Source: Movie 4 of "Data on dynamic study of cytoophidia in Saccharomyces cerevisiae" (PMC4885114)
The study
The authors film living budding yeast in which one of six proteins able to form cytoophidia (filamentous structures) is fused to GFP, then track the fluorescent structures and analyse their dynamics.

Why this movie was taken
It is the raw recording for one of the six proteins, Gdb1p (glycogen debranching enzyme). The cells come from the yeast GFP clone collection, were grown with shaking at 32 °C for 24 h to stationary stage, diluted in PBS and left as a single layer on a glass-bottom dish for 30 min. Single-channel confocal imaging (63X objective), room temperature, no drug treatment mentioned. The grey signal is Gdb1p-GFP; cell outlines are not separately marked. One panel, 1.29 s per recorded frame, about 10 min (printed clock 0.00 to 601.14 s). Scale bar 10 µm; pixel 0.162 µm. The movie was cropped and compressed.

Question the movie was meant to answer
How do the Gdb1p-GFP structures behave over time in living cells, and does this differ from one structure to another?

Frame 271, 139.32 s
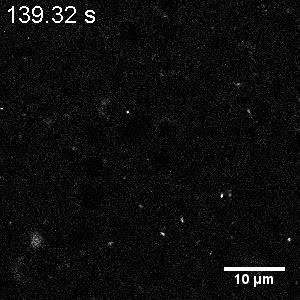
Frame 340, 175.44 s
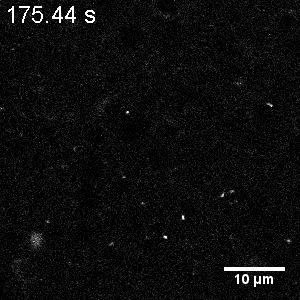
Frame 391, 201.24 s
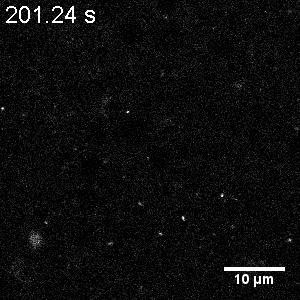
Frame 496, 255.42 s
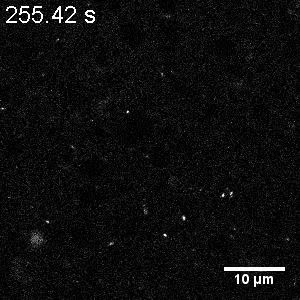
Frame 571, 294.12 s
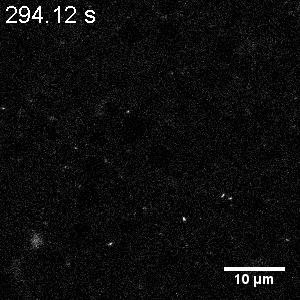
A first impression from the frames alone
A filament keeps its slant for about six minutes, then flips and shifts within tens of seconds. Seen: this Gdb1p rod keeps nearly one slant from about 125 to 490 s, apart from brief compact views. It then takes the opposite slant by 503 s and shifts about 1 µm by 516 s. Neighbouring rods of similar length turn within seconds. Inference: rotation and travel were blocked together and released together, as expected for a tether, a wedge beside a vacuole or a local solid-like pocket. Simple viscous drag would not give one long hold and one release. It is a single event, and a second filament replacing the first is not fully excluded.

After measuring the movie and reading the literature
An enzyme rod sits still, then breaks free
In one starved yeast cell, a tiny rod of a glycogen-breakdown enzyme pointed roughly the same way for about six minutes, apart from one brief excursion, and then turned and moved over a micrometre within about 20 seconds.

Seen in one filament, and in 1 of 26 testable tracks across four movies: a long hold followed by a joint turn and move. The cause is untested, because the movie has one plane, no organelle marker and no perturbation.

The Gdb1p rod at the left of the lower group takes a clear slant at about 129 s and keeps it within a 33-47 degree band until about 495 s. Over short lags its angular wandering is measurement noise, with a slight rise by 194 s. At 345-359 s it looks shortened and shifts by up to 0.4 um. It returns to within about 0.12 um, but 12 degrees from its earlier slant, so it does not have an exact memory of direction. At about 494-497 s angle and position leave their bands within about 4 s of each other; the turn leads and travel continues. By about 517 s the rod lies 1.38 um away, nearly horizontal, and stays so for almost a minute.

Drift or a rolling cell does not explain this: nearby tracks moved at most 0.2 um and the adjacent dark body stayed in place. A single rate of rotational diffusion does not fit, since the hold allows about 3 degrees in 20 s (inference). Exchange for another filament is unlikely but open: the path is continuous, yet the signal halves within one frame at 513 s.

The first reader's contrast with neighbours is wrong. Three of 8 other Gdb1p filaments, and 18 of 21 elongated tracks in Glt1p, Acc1p and Asn1p movies, hold a direction for over four minutes (sites 6 and 17 merged). Holding is common; this release is not repeated in those movies (0 of 19 testable tracks). Gcd2p and Pfk2p movies had no elongated long track to test.

The best explanation is a rod caged or stuck in crowded, starved cytoplasm that escapes once. Its slant fits the rim of the dark body during the hold and just after release, but not at the start or end, and this is no rule across tracks. Tether, wedge and solid-like pocket stay undecided.

The source paper plots only population displacement for Gdb1p, exponent 0.55. Its companion, the nearest known result, reports sub-diffusion and fast and slow filaments. Reduced mobility in starved yeast is established. What remains new is one example with direction as the read-out. The next step is orientation dwell times for many rods in 3D with a vacuole marker.

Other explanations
1. Rod lies on a dark body (probably the vacuole) and turns as it slides round the rim (about 20%; compatible with caging). For: hold slant 35-47 deg against rim tangent 29-38 deg; 170 against 169 deg after release. Against: fails at 10-128 s (167-168 vs 16-27 deg) and 570-602 s (116 vs 170 deg); across tracks tangency is not better than chance (p = 0.31 Gdb1p, 0.15 Glt1p, 0.06 Acc1p on two tracks, 0.89 Asn1p).
2. A second filament replaces the first at about 513 s (about 12%). For: signal halves within one frame as the spot reaches the new site. Against: continuous path with no step above 0.35 um; the turn begins while still bright; extra peaks nearby are few and scattered (0.25 per frame). A move out of focus would also dim it. One plane cannot decide.
3. Tilt out of plane contributes to the apparent angle change (not excluded; part of any reading). For: compact views at 345-359 s and about 494 s.
4. Whole-cell roll or stage drift (about 3%). Against: checks.
5. Motor transport (about 2%). For: 1.4 um in 20 s. Against: irregular steps; the companion paper argues against motors but not against brief bursts.
6. Free diffusion at one constant rate: does not fit (inference).

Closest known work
Nearest: PMC4920916 (opened at passages), the companion paper from the same imaging project. Same: filaments sub-diffuse, some highly dynamic and some slow, Glt1p prefers the cortex. Left as new: one filament switching between hold and move, with its direction measured.
PMC4885114 (opened): same movie; population MSD only.
PMC4850707, Munder 2016 (opened at passages): acid, dormant yeast becomes solid-like with less particle mobility and widespread assemblies; no rod orientation in the passages read.
PMC4811765, Joyner 2016 (opened at passages): starvation and quiescence confine mRNPs; cell shrinks and vacuole swells; no rods.
PMC6220823 (opened at passages): cytoophidium movement, fusion and fission in HeLa; no hold and release in the passages read.
PMC5680342 (search abstract only): glass-forming cytoplasm.
PMC5638882 (search abstract only): rotation of rod-shaped cargo tracked in live cells.

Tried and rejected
Against my reading: tangency to dark bodies is not a general rule; tangency fails for the target at both ends of the movie; the slant after the excursion is not the slant before, so 'memory' was dropped; brightness halves at 513 s; position and angle change points differ by 13 s although onsets agree; no repeat in 19 testable tracks elsewhere; Gcd2p and Pfk2p not testable.
Failed or uninformative: first crop used wrong coordinates (corrected); one parallel fit returned nothing; its rerun timed out, so Acc1p and Asn1p were finished with long tracks only; free-diffusion simulation uninformative because the fitted slope was negative; first change-point scan missed the target event because its gap was too short, the wider gap finds it (67 deg, 1.26 um at 516 s); masked background registration failed and is not used. The scan needs a continuous track, so releases with larger jumps or loss of focus would be missed.

